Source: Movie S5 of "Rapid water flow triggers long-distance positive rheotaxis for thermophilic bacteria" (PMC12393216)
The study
The authors put Thermus thermophilus HB8, a rod-shaped bacterium without flagella, on glass in a heated flow chamber (70°C), apply water flow with a syringe pump, and test how the cells behave and what part type IV pili play.

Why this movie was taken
It compares wild type with strains lacking one or both of the putative pilus ATPases, PilT1 and PilT2. Phase contrast, no fluorescent marker, nutrient-free buffer. Four panels: WT (top left), ΔpilT1 (top right), ΔpilT2 (bottom left), ΔpilT1 pilT2 double mutant (bottom right). Cells may lie flat (horizontal) or be attached by one pole (vertical); white arrowheads in the first frame mark vertical cells picked out by the authors. Flow of 40 µm/s near the glass comes from the right, starting at 1 min; blue arrows and the label "Flow on" show it. The clock is min:s, 00:00 to 03:59, about 1 s per frame. Scale bars 20 µm.

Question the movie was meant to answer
How do cells of each strain behave before and during water flow, and does losing either or both ATPases change this?

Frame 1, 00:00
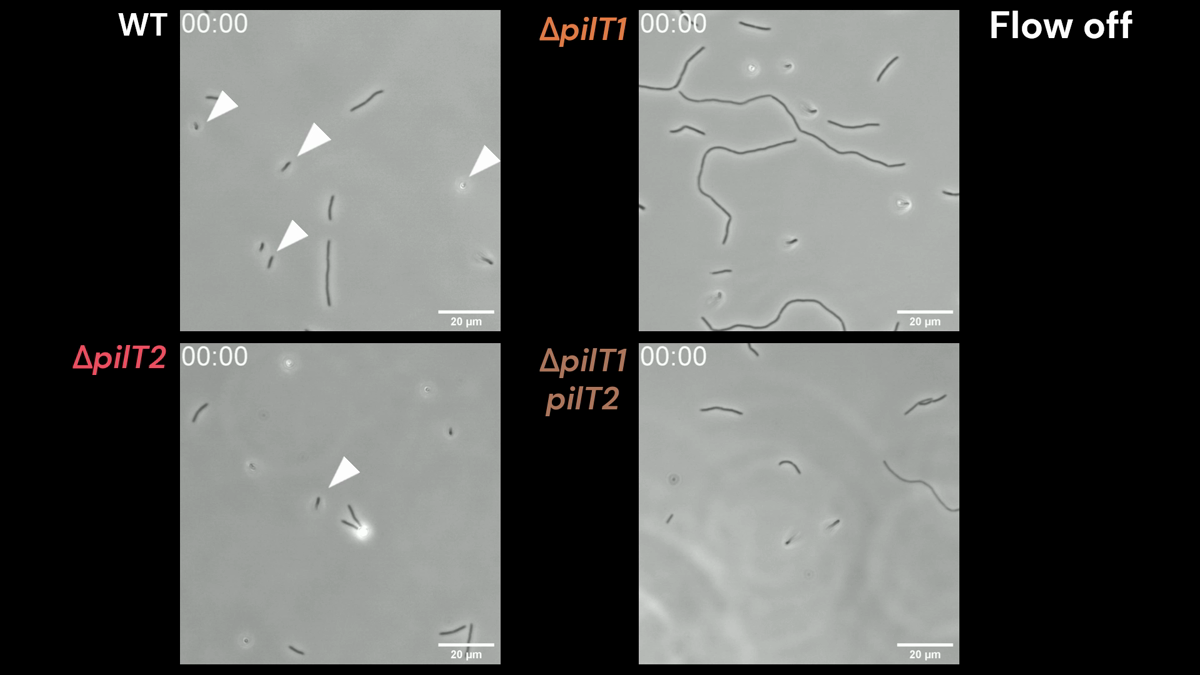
Each panel holds *Thermus thermophilus* rods on hot glass. They have no flagella, so any active surface movement should depend on type IV pili. In well-studied bacteria, an ATPase assembles these filaments from membrane pilins, the tip sticks to a surface, and a PilT-type ATPase disassembles the base, pulling the cell forward. Polar pili could also hold a rod upright by one end, exposing it to flow differently from a cell lying flat. The deletions test whether PilT1 and PilT2 are each needed, and the coming flow tests whether movement takes a direction from shear.

The cells now sit in still buffer with both postures present. Four wild-type cells are marked as vertical, appearing as short, foreshortened or haloed bodies beside flat rods; one is marked in ΔpilT2. None is marked in ΔpilT1 or the double mutant, although ΔpilT1 also has a few small haloed cells that may be tilted or standing. ΔpilT1 also carries filaments tens of micrometres long, and the double mutant has one; these are probably chains or undivided cells, but a few cells per field cannot tie that to the mutation. A single frame shows posture, not motility, so the minute before flow must provide each strain's baseline.

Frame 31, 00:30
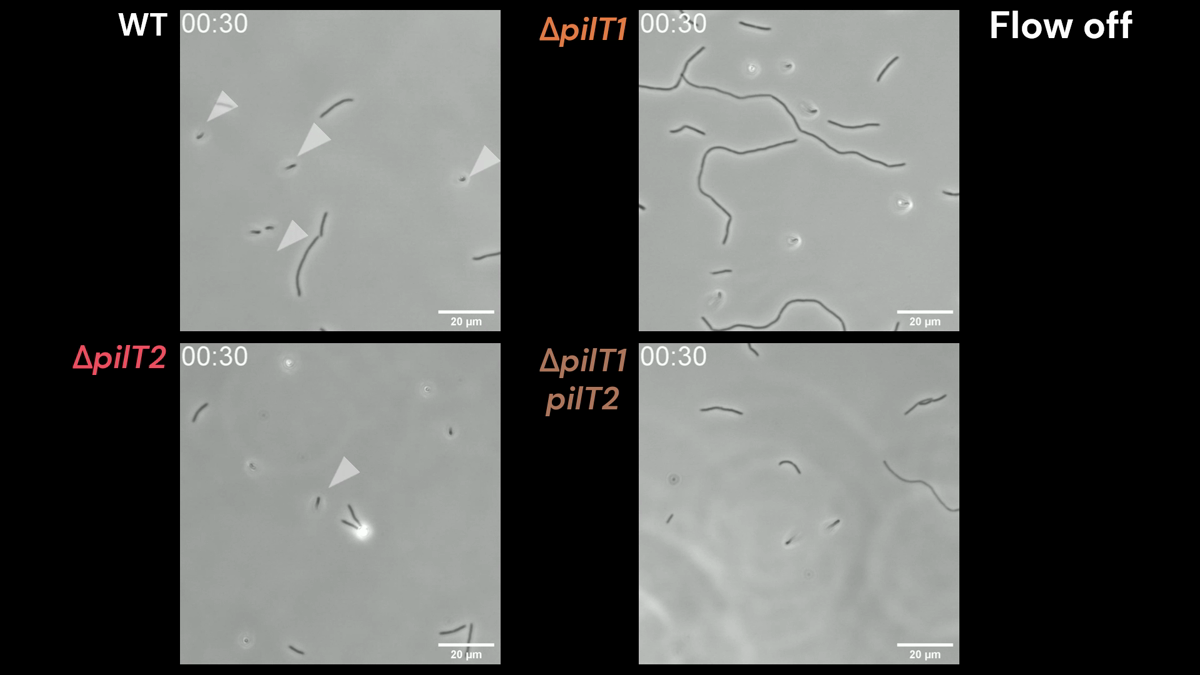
Wild-type cells are already crawling and pivoting without flow, while cells of all three mutants do not crawl. The upper flat rod shifts about 10 µm along its length and bends. A shorter rod meets the end of the long one at about 20 s, then slips alongside it as the long rod curves. The marked upright cells swivel and tilt in small steps, and the lower one travels several micrometres toward its neighbour. Wild-type cells share no common heading, which argues against drift and suggests that pili pull in varying directions, probably by repeated extension, attachment and retraction.

Mutant cells are not completely still. The free end of one ΔpilT1 filament swings about 7 µm between 00:05 and 00:08 and later comes to lie against a neighbouring filament, while the rest of its body stays put; a bent, weakly held end probably sprang loose. One short ΔpilT1 cell rises from low to strongly haloed by about 00:26, so standing up does not strictly need PilT1. Neither cell travels. In this half minute, then, crawling appears only with both ATPases, as expected if both support retraction. Unretracted pili might also pin mutants to the glass, but pili are not visible here. The marked ΔpilT2 cell persists, so holding that posture does not require PilT2.

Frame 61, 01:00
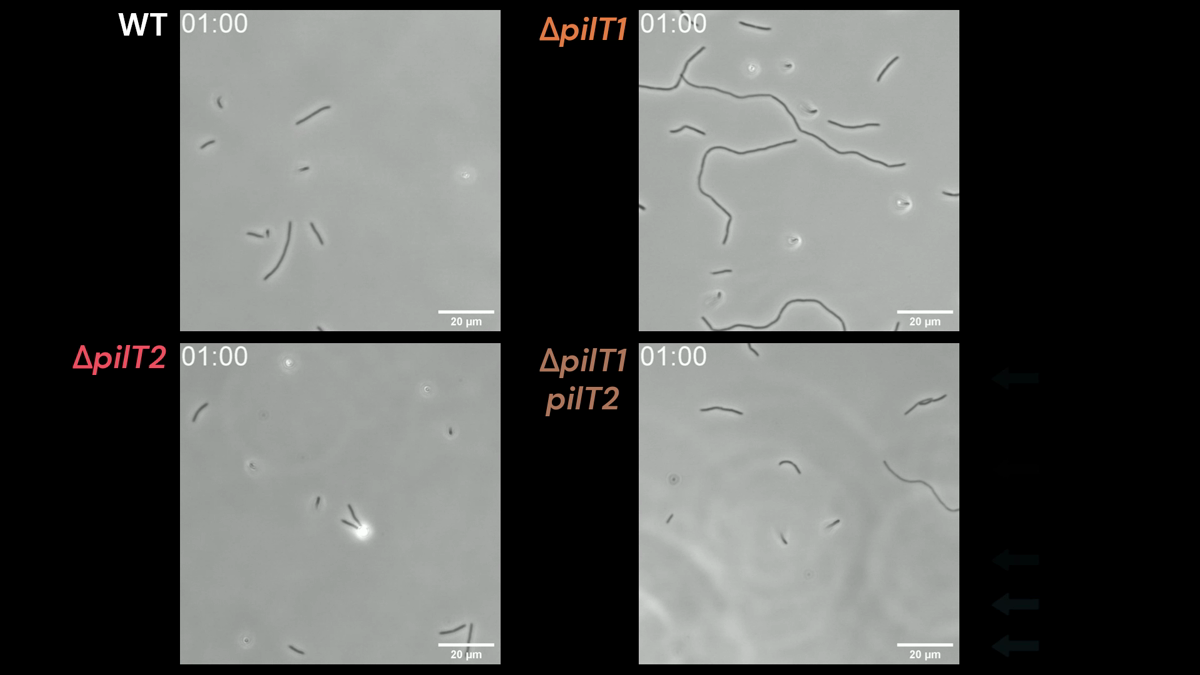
Wild-type cells keep moving in still buffer, and individual cells now switch posture, so upright and flat are reversible states. The central marked cell stands up by about 35 s, gaining a halo, and tips over again at 60 s; the right-hand one alternates between the two. Pili at one pole probably hold the cell while new attachments and pulls tilt it.

The long rod travels roughly 12 µm, largely sideways, leaving the shorter rod that lay against it; pulling from both ends could explain this. So their contact was temporary. Another rod leaves the field in the opposite direction, so headings remain mixed before flow.

Mutant cells still do not travel, but one haloed ΔpilT2 cell tips low at 00:50, stays down for about 5 s and stands again at 00:55, before any flow. Losing PilT2 therefore does not abolish reversible posture change; PilT1 could drive it, although a passive wobble on a polar tether is possible for a single event. One short double-mutant cell swings about one end at 00:59–01:00. Because flow is just starting, this is probably passive turning around an anchored pole. It is too early to judge any wild-type flow response.

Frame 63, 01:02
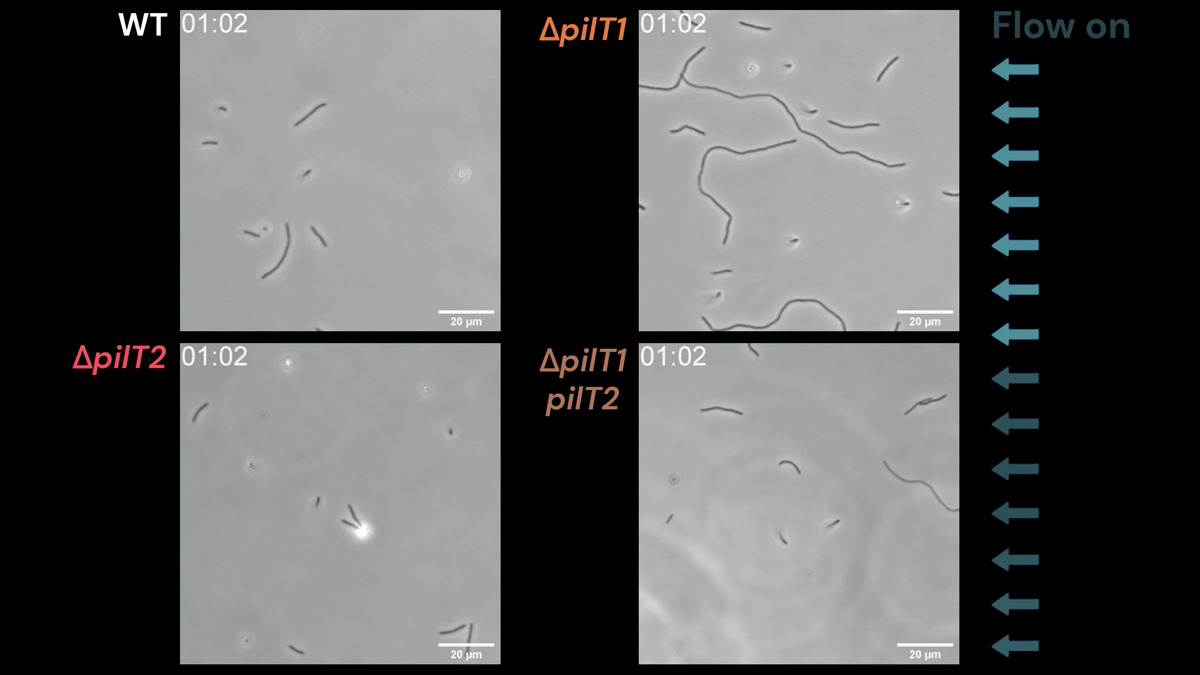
The first seconds of flow leave every cell attached, and the wild type still shows no common heading. At the stated 40 µm/s, a loose cell would be carried tens of micrometres in this time, so adhesion is resisting drag, although flow may still be building up.

Wild-type cells shift by only a micrometre or two. The upper flat rod slides slightly and steepens, while several short cells swing to new angles, one turning nearly parallel to the flow and the central one turning away from it. The haloed cell off to the side shifts slightly downstream. These mixed turns resemble the pre-flow pivoting and probably still reflect pilus pulls, with some passive turning possible.

In ΔpilT1, at least three haloed cells lose halo or lengthen together while one pole stays in place, and the double-mutant cell that swung also lengthens. Their shared timing with flow onset suggests that drag tips cells around anchored poles. The haloed ΔpilT2 cells do not tip. Flat mutant rods stay fixed, so flow alone does not slide them along.

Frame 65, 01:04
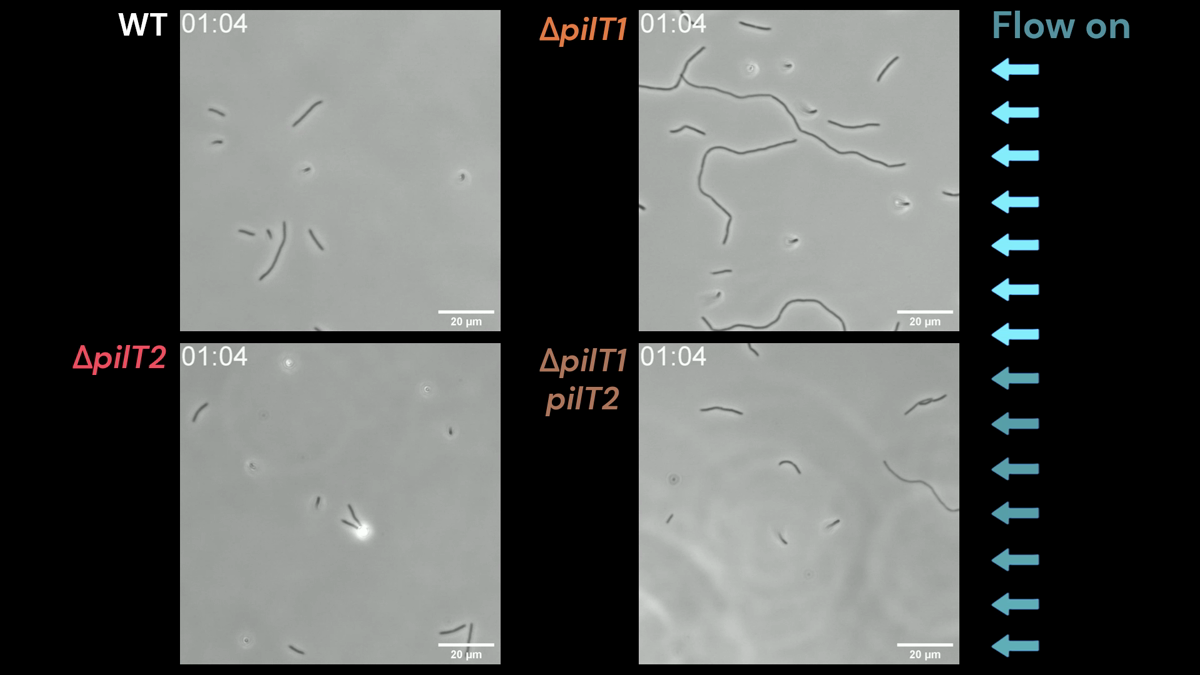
Wild-type cells keep working their attachments under flow, and one short cell now moves against it. This rod shifts about 2–3 µm upstream while its image shortens, so it is probably being pulled toward an upstream attachment while tilting up from the glass. Drag would push it the other way, so pilus retraction is the likelier motor, although one short step is not yet a directional response.

Its neighbours still differ. The small cell just above it lengthens into a flatter rod toward the downstream side, the central cell becomes more upright, and the far haloed cell darkens as its tilt changes. The long rod straightens and shifts a micrometre or two downstream, which drag could assist.

No mutant cell leaves its spot. Several ΔpilT1 cells keep flattening slowly around a fixed pole, in one direction, as drag would produce. Wild-type cells feel the same nominal flow yet turn in various directions and rise as well as fall, so passive drag alone does not readily explain them.

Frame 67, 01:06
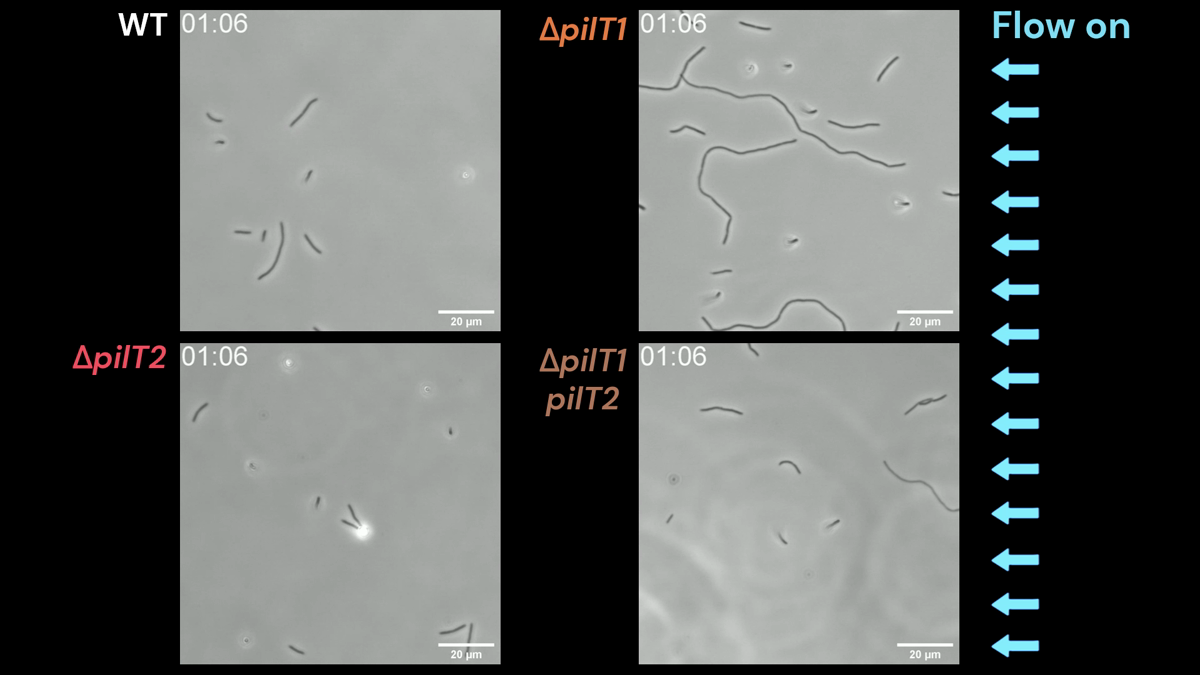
Wild-type cells keep re-gripping the glass and changing posture, and several now edge downstream. The upper flat rod and two neighbours of the long rod each shift roughly 1–2 µm with the flow, while the long rod itself nearly holds. One of these neighbours, the small cell beside the long rod, swings toward flat within two seconds. The central cell tips down crosswise to the flow, while the far cell becomes strongly haloed, suggesting that it stands up, and sits slightly upstream.

The short cell that moved upstream earlier lifts, shifts about another micrometre upstream, then partly settles back onto the glass. That change of posture looks like a changing set of pilus attachments rather than sustained upstream travel, so upstream bias remains unproven.

Mutant cells stay at their spots under the same nominal flow, with only slow further flattening of tilted ΔpilT1 cells. The wild-type downstream creep is therefore probably not simple drag on firmly attached cells. Active pilus turnover may pull cells or release anchors so drag can move them; these frames cannot separate the two.

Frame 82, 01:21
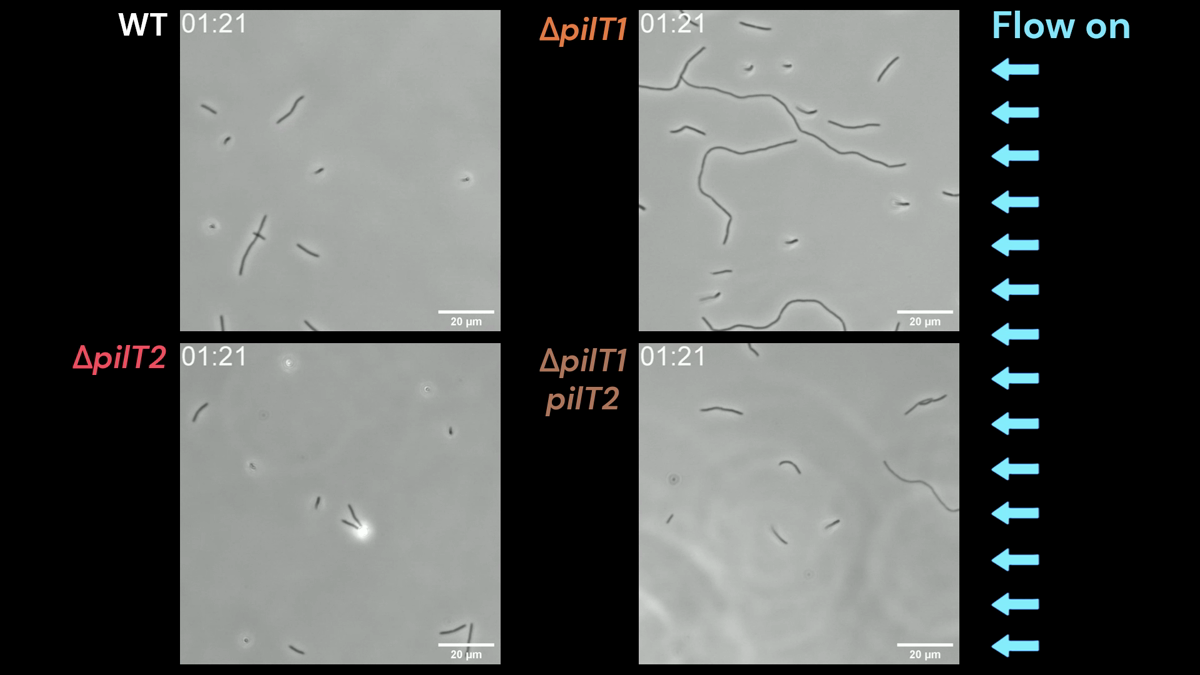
Wild-type responses to flow are beginning to separate by posture. Flat rods mostly move downstream: the long rod travels about 6 µm, largely sideways, and the upper rod about 4–5 µm. Two short, repeatedly tilting cells instead advance about 2–4 µm upstream in small steps. Drag cannot drive that advance, so pilus retraction toward upstream attachments is the likely motor. A standing cell probably feels more drag and may be tilted so that its pulls are biased upstream, but two cells are few.

Posture remains changeable, and one cell links it to travel. A flat neighbour of the long rod, about 5.5 µm long, moves roughly 10 µm downstream, rises at 01:13–01:15, and then stops losing ground, so standing ends downstream travel in the same cell. The far cell tips down and stands up repeatedly with little net travel, as if anchored by one pole. The long rod slides across a small tilted cell, which largely stays put, so their overlap need not mean adhesion.

Mutant cells do not travel. At least four ΔpilT1 cells and a short double-mutant cell come to lie flatter around a fixed upstream end, probably tipped passively by drag; the ΔpilT2 cells barely change tilt.

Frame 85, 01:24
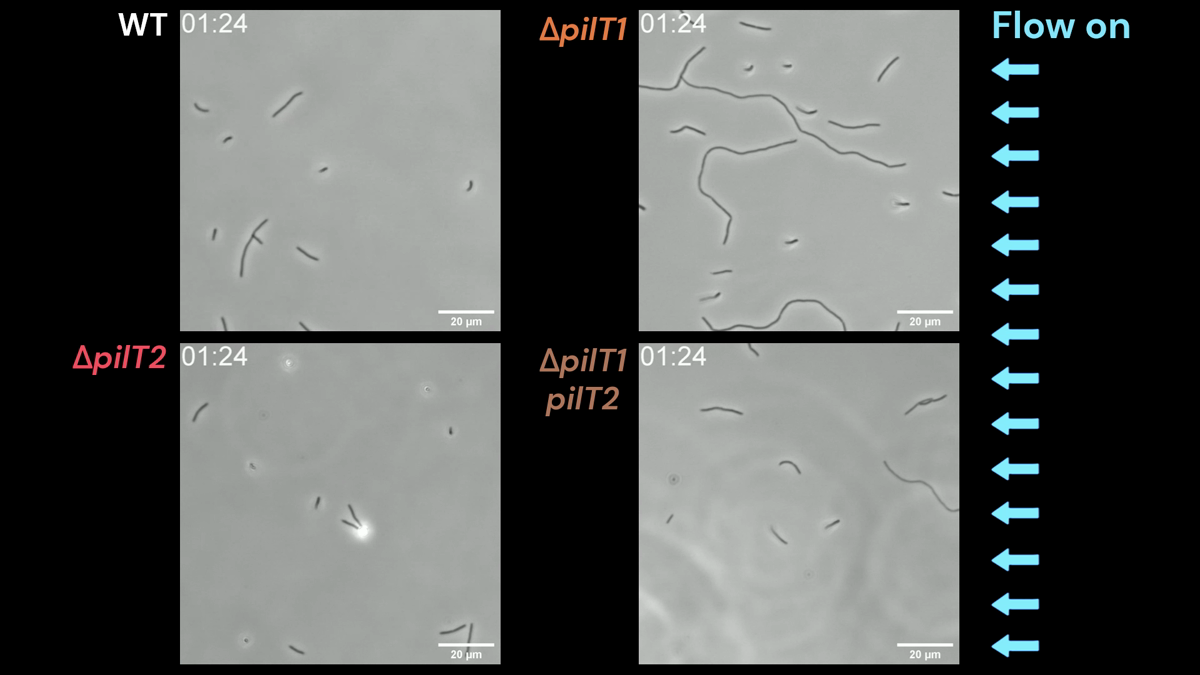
Wild-type cells now pair brief standing with upstream steps. The central cell and the far haloed cell both become upright and haloed at 01:23, then tip down at 01:24, each ending about 1.5 µm farther upstream. Retraction of pili gripping upstream probably shifts the cell as it rises, and another attachment then pulls it down; drag would tip or carry it downstream. A third haloed cell stands at 01:22, then flattens and travels about 3 µm mostly across the flow, so steps are not strictly upstream.

Flat rods still show no upstream progress. The rod nearest the downstream edge bends and slips about 2.5–3 µm downstream, and the upper rod shifts about 1–2 µm, partly across the flow. The long rod bows downstream while its ends barely move, as expected if polar attachments hold them and drag pushes the middle. The small cell it was crossing now touches it end-on.

Mutant cells show no such steps, but three seconds is too short to say that an ATPase is required for them.

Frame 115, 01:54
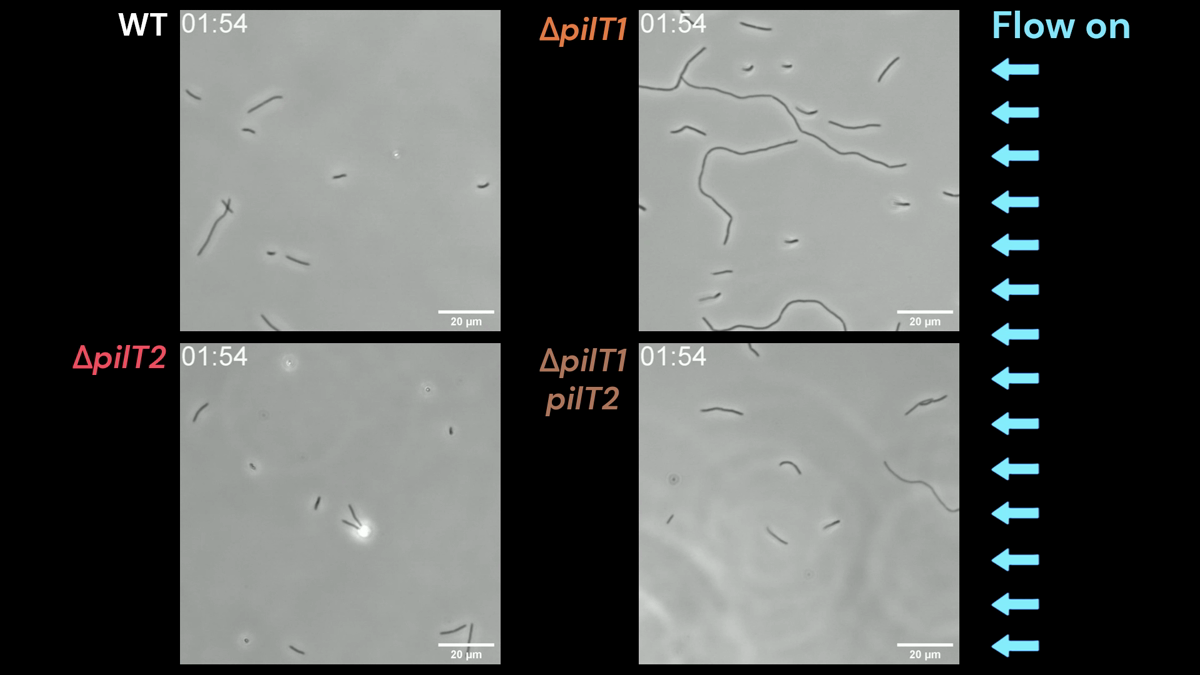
Wild-type cells now sort clearly by flow direction. Five short-looking, repeatedly tilting cells finish about 4–8 µm upstream, so the bias no longer rests on two cells. Most lie closer to the flow axis, suggesting that drag swings each cell around an anchored pole until its pili pull upstream. The far cell strongly stands around 01:29 and partly rises again near 01:44–01:49, yet gains ground overall.

One of the five is the rod that earlier ran downstream while flat and then stood up. It now works about 5 µm upstream in a tilted posture, passes the long rod and reaches its upper end. Its body length has not changed, so a change of posture or of the gripping pole probably reversed it.

Flat rods keep going downstream: the long rod and one near the field edge travel roughly 13 µm, the upper rod about 8 µm. The long rod stays crosswise and leaves behind the cell it touched, so that contact was temporary. Pilus turnover at both poles probably allows this sideways travel, with drag setting its direction.

Mutant cells gain no ground in either direction; tilted ΔpilT1 cells only settle slightly lower.

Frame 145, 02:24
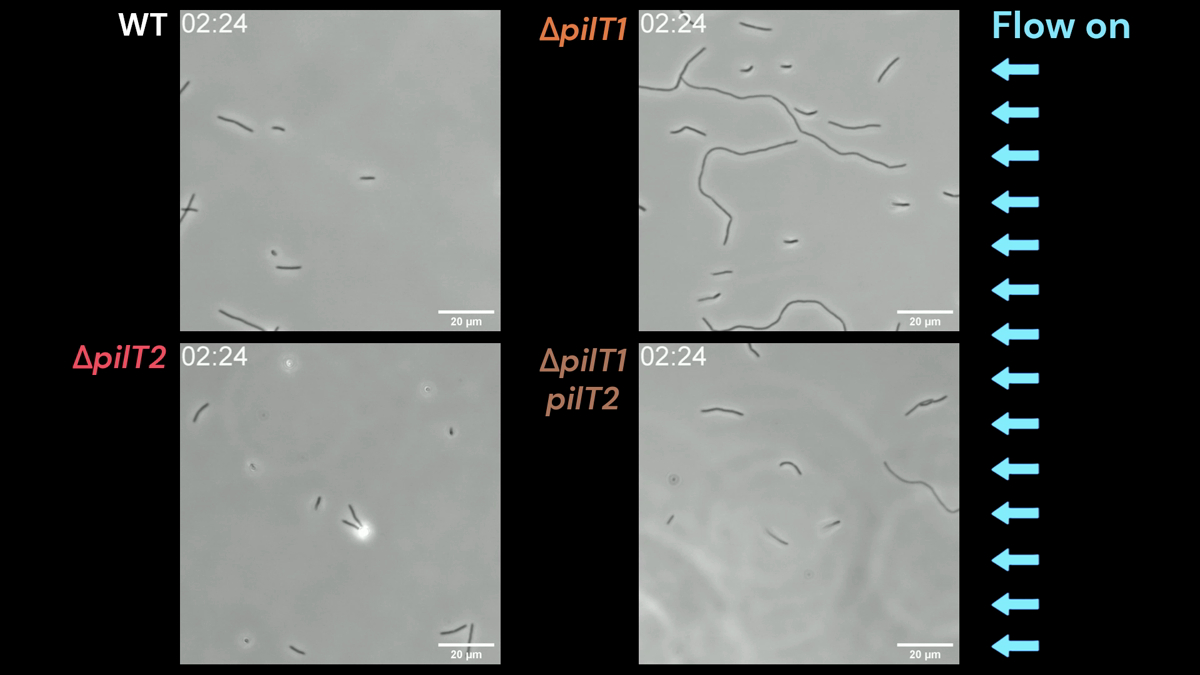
Wild-type cells sustain two opposite kinds of travel. The central short cell and the one beside the upper flat rod each advance about 10 µm upstream, and the far cell stands briefly, then exits by the upstream edge. The upper rod moves about 10 µm downstream, passing its upstream-going neighbour, so opposite local currents are unlikely. It swings through alignment with the flow without reversing, so orientation alone does not set direction. At about 0.3 µm/s, it travels far slower than the water, probably because pili keep releasing and re-gripping while drag biases the net displacement.

Sorting is imperfect: one short cell slips back, stands near 02:14 and gains only about 1 µm. The small cell at the long rod's end travels about 13 µm downstream with it, suggesting adhesion or entanglement. Upstream cells often look low and elongated, so continuous standing seems unnecessary, though body length remains a possible factor.

All three mutants stay in place, with no delayed flow response.

